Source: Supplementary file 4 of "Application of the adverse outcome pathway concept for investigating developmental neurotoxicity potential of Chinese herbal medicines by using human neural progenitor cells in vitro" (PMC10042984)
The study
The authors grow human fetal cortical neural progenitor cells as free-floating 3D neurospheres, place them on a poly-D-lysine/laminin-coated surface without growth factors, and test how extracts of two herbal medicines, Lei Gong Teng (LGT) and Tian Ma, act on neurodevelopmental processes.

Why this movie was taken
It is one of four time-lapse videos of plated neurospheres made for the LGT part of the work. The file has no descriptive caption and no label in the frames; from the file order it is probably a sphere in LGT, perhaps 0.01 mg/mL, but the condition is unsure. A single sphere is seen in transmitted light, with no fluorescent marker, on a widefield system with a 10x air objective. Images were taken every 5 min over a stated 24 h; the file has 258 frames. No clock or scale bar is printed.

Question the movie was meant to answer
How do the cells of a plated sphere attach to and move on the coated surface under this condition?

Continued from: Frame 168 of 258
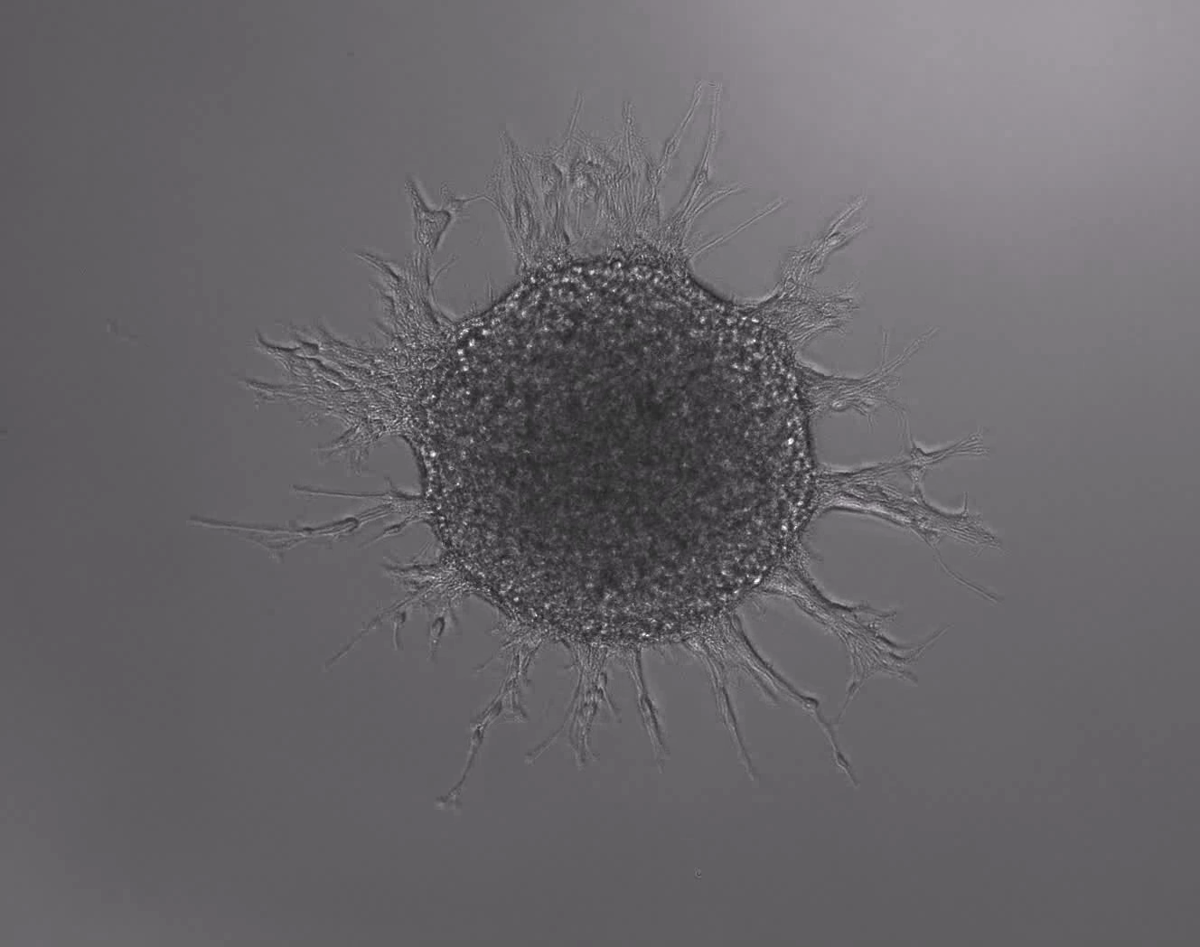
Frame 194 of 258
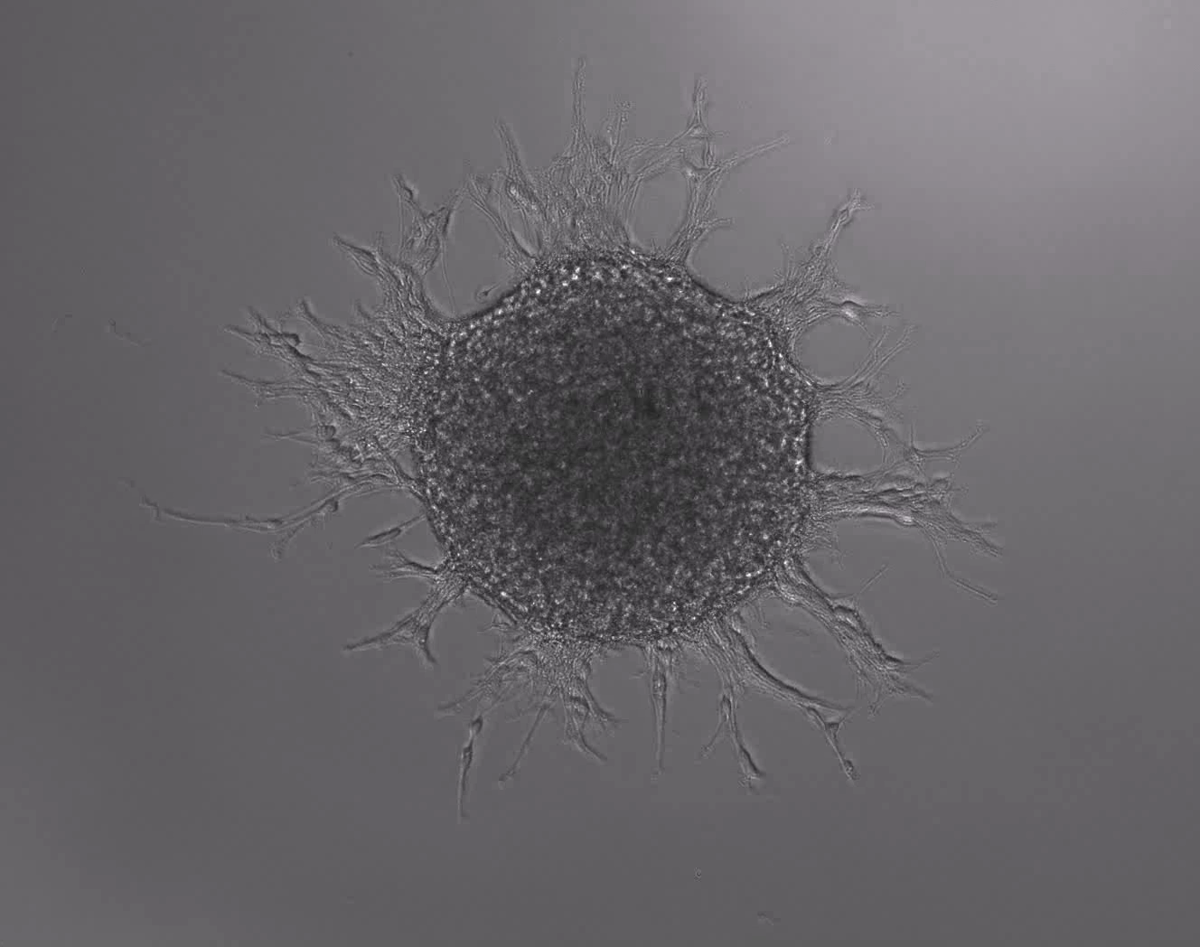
Neighbouring bundles are knitting together into a web, and more cells seem to be entering it, although the sphere still does not disperse. Over just over two hours, side branches between bundles on the flank opposite the first leaver's close rounded gaps that had been open outward. Near the upper pole, straight processes condense into a branched bundle that reaches toward its neighbours. This extends the earlier linking, probably through lateral adhesion and pulling between contractile processes.

On the first leaver's flank the outgrowth has become a second broad fan, denser and more granular near its base, and the neighbouring long process now appears to join it. Rim cells are probably moving into these shared roots, though merging processes could contribute. Near the lower rim, a spindle with two body-like swellings stands out on a long process whose link to its bundle has thinned. It could be one cell or two in tandem starting to separate.

That long process beside the fan gains roughly 15–20 µm per hour (assuming a 0.3 mm sphere), while several tips on the opposite side stay put. The mass keeps its width, so cohesion still resists traction.

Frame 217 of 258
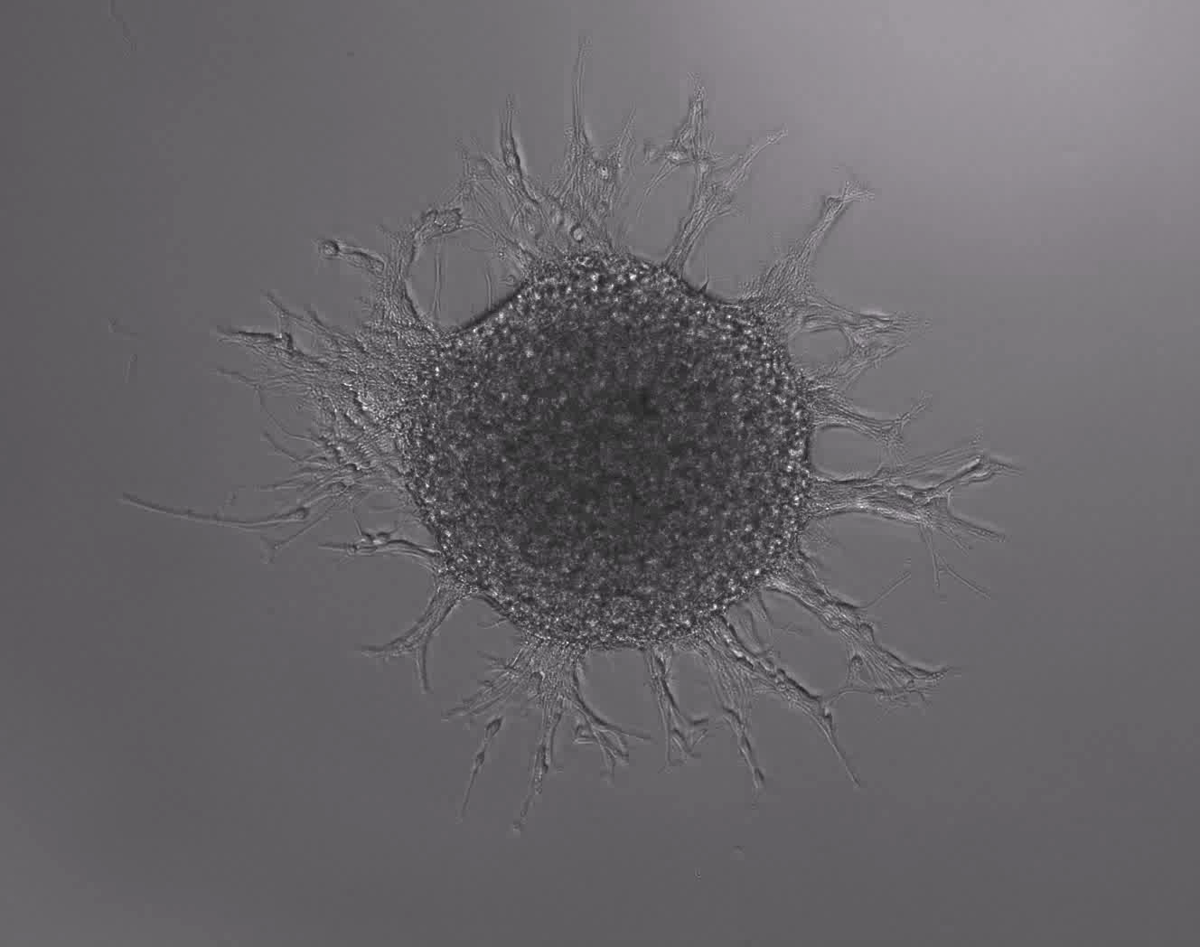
Cells are now using the web as a route out, so cell-body entry is becoming clearer even though the sphere still does not disperse. Over nearly two hours, thickened or rounded bodies stand out along upper-pole bundles, including one just outside the rim late on. Beside the long process next to the fan, a short, apparently isolated segment is replaced by a longer, rim-connected arm carrying body-like swellings, probably cells joining or moving along it.

The web also remodels. On the flank opposite the fan, rounded gaps narrow and become crossed by strands, consistent with contraction or new links. Near the upper pole, a forked bundle bends into an arch over a taut, flattened border, while one tip rounds up, perhaps losing grip.

The spindle below now looks almost disconnected, supporting separation, though its far tip hardly moves. Its two swellings draw apart and together again along a thin strand, which leaves open whether it is one cell or two. A neighbouring process gains about 20 µm per hour, the long process about 10–15 (assuming a 0.3 mm sphere). The core keeps its width.

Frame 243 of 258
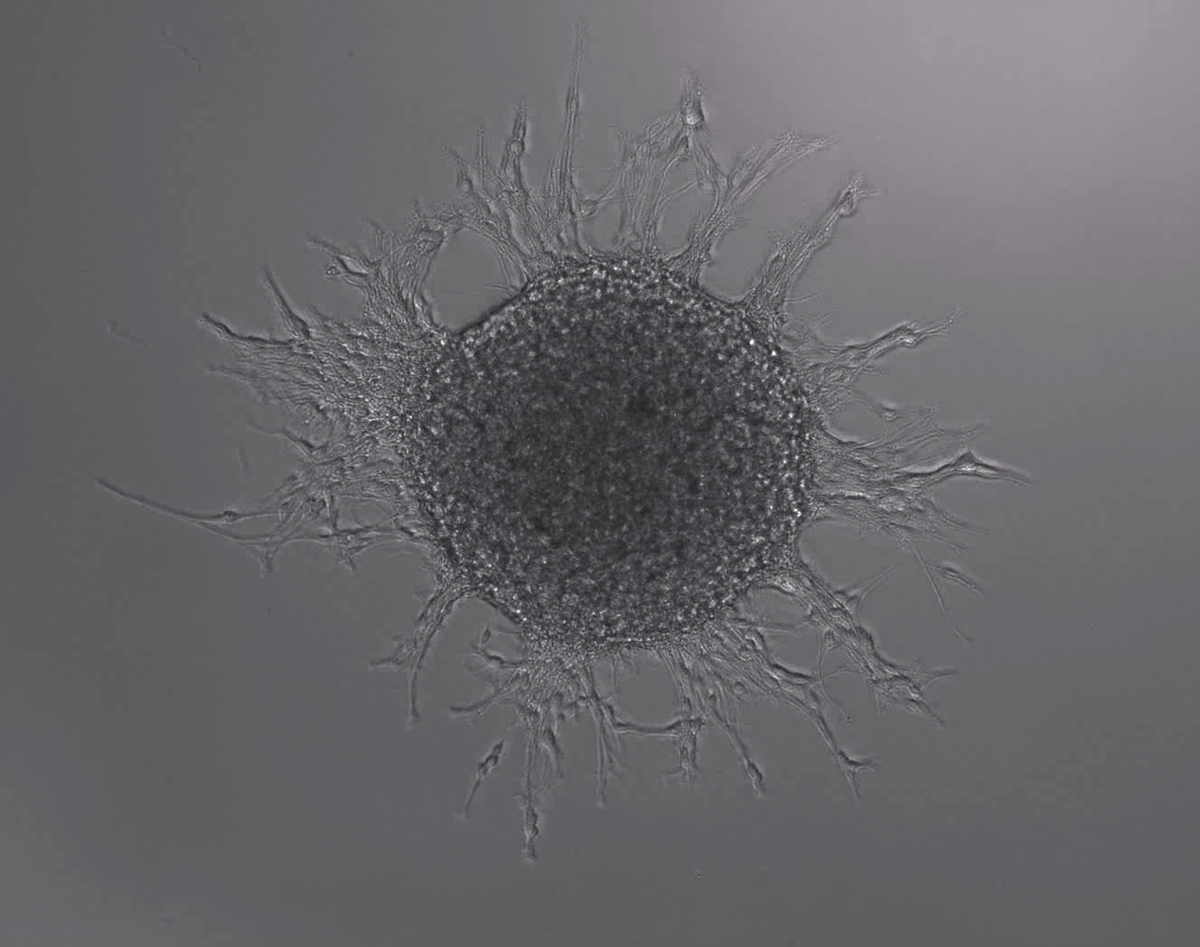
The web proves dynamic: over just over two hours, cells dismantle some links and build others, while the sphere stays cohesive. On the flank opposite the fan, one rounded gap opens outward as its outer link disappears, and another is overrun by roughly parallel processes. A small star-shaped cell lifts off a bundle there and is left in the open gap, held by thin processes. These contacts therefore seem reversible, probably because adhesions yield to pull or merge with new outgrowth. Near the lower rim, a side branch instead reaches the neighbouring bundle and becomes a straight bridge, closing a new loop.

More cells loosen at the edge. The lower spindle breaks its trailing link at about 19.5 h, its two swellings close up, and it shifts outward at about 10 µm per hour (assuming a 0.3 mm sphere) while its far tip stays put, as expected if a cell releases its rear and contracts toward an anchored front. On the opposite flank, a cell body slides out along a straight, bare process at roughly 15 µm per hour and ends on a thin tether.

The rounded tip near the arch spreads again, which favours temporary loss of grip. The fan thickens and its neighbouring arm joins the long process, whose tip gains about 10 µm per hour. One upper-pole tip gains 15–20. The core keeps its width.

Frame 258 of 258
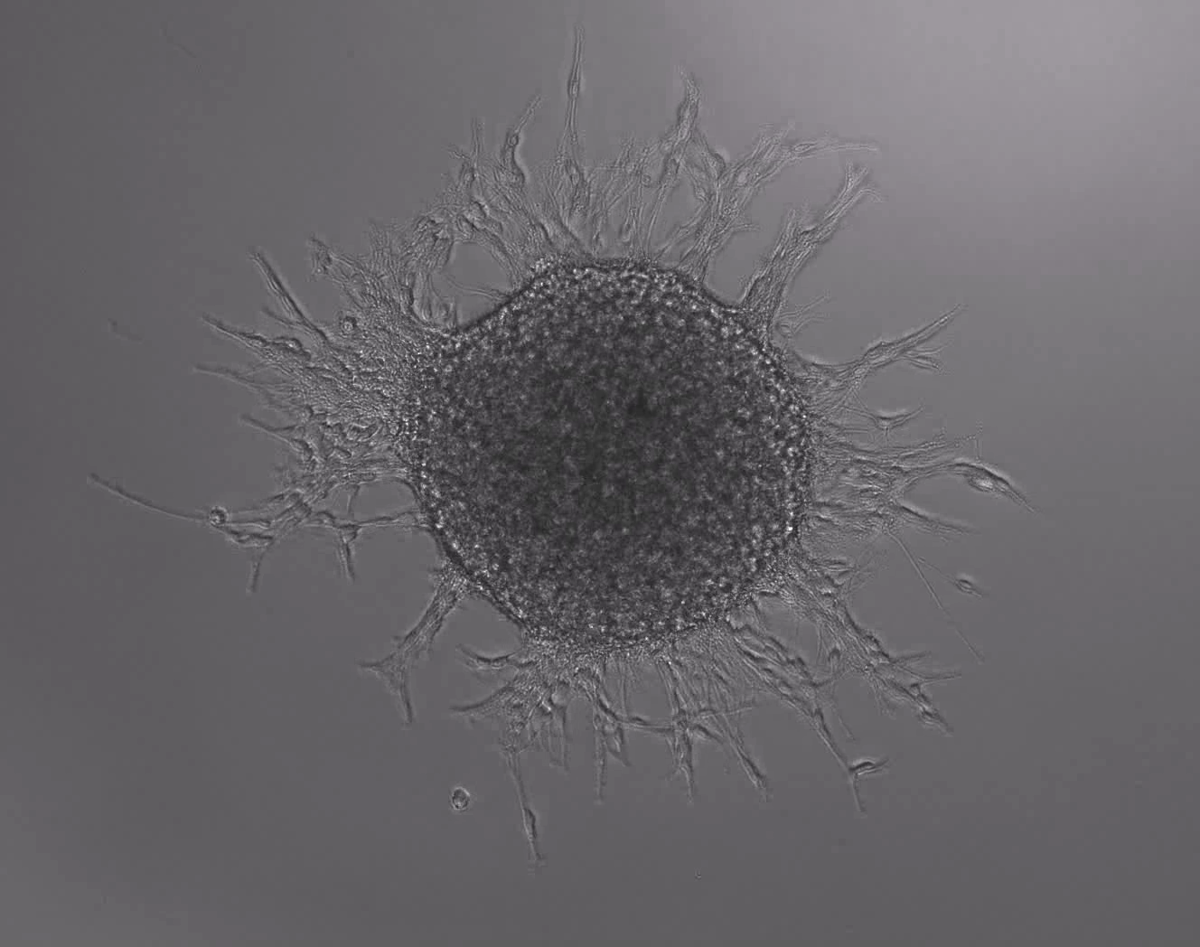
The movie ends with single cells changing their grip while the sphere holds together. The separated spindle draws into a ball near its former far tip, moving about 45 µm in 55 minutes (roughly 50 µm per hour, assuming a 0.3 mm sphere) and then stopping, which supports contraction toward that anchor. Its last process is drawn in and it stays round for the final 25 minutes, so it may be losing adhesion, entering mitosis or dying; no division is visible. A swelling on the long process also rounds up midway, while the distal process persists. Conversely, the rounded cell at the bundle tip near the arch elongates, and the star-shaped cell on the opposite flank spreads again. The tethered cell there edges outward on its thinning link. Below, another spindle-shaped body also trails a thinned link and may be starting to separate.

The web keeps remodelling: a bare gap opens between the long process's base and the rim, while new processes cross the lower loop. One upper-pole arm gains about 30 µm per hour; the long process gains under 10.

Cells here attach and extend well, but few leave. Two companion spheres released many more cells over the same time, so dispersal is limited in this one, but unconfirmed conditions mean that Lei Gong Teng cannot yet be named as the cause.

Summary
A neurosphere's cells face two opposing demands: adhesion to one another, and integrin-based grip on laminin, which lets rim cells extend processes and pull. Here grip came first. Fine processes already fringed the sphere at the start and lengthened all around it. By about 4 h (frame 46) the first cell bodies were moving out along them, and by 6 h the smooth border had roughened. Leading did not last: the first cell out stalled, rounded up and was overtaken by a neighbour and covered, while a cell on the opposite flank crossed to another process and used it as a track.

From about 8 h the even fringe gathered into bundles, and the border bowed inward between them, probably under actomyosin tension. From 10 to 16 h bundles thickened, linked sideways, once through a single stretched cell, and formed a web, while broad fans grew denser. From 16 h body-like swellings became common along the web. After 18 h some links broke as others formed, and a spindle-shaped cell, or two in tandem, separated near 19.5 h and then rounded up.

By the end (about 21 h by frame count) the longest process reached nearly one original sphere diameter beyond the rim, yet the mass had widened only about 5%. Cohesion evidently still resisted traction.

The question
The movie largely answers how these cells behave. Rim cells attach by extending processes in all directions (frames 1–71). They then consolidate these into bundles and a web (frames 94–194), and some bodies advance along these tracks in stops and starts (frames 46–138, 217–258). Few cells become fully detached, so outreach is robust while dispersal is limited. Tips typically gained 10–20 µm per hour and moving bodies about 10–50, assuming a 0.3 mm sphere, the usual size in this assay (PMC8915868).

The paper's other three movies put this in context. Two spheres already had cells spread around them by 6 h, later shed many migrants on a dense radial carpet, and widened about 20%. A third made only short anchors, lost them in steps and ended as a bare round ball. This sphere lies between these extremes. If the file order follows rising dose, that would fit graded inhibition, but no movie carries a condition label. One sphere per movie, unlabelled glia and neurons, and cells hidden inside bundles also limit the conclusion, and spheres may have started at different times after plating.

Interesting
1. Processes gather into tensioned bundles while the border bows inward (frames 71–194). This could mean cells pull collectively on the sphere, or weaker laminin adhesion could favour cell-cell bundling; the two companion spheres that dispersed kept a more even radial carpet. I am fairly sure of tension: in the companion that detached, the drawn-out mass became rounder when its anchors let go. Its cause here is unsure. Laser-cutting a bundle should make it recoil; varying laminin, blocking integrin β1 and inhibiting myosin II, with matched controls, would separate the causes.

2. Outgrowth becomes uneven: some sectors build dense fans while others keep discrete bundles (frames 138–258). Local differences in cell type or coating could explain this. The asymmetry is clear, its origin a guess. Staining for glial and neuronal markers after imaging, with fluorescent laminin, would test it.

3. Migrants repeatedly round up, several for about half an hour to an hour, and most re-spread, but the separated spindle below the sphere stays round at the end (frame 258). It could be entering mitosis, losing grip or dying. Rounding is certain, fate unknown. Longer imaging with a nuclear marker and a caspase reporter would decide.

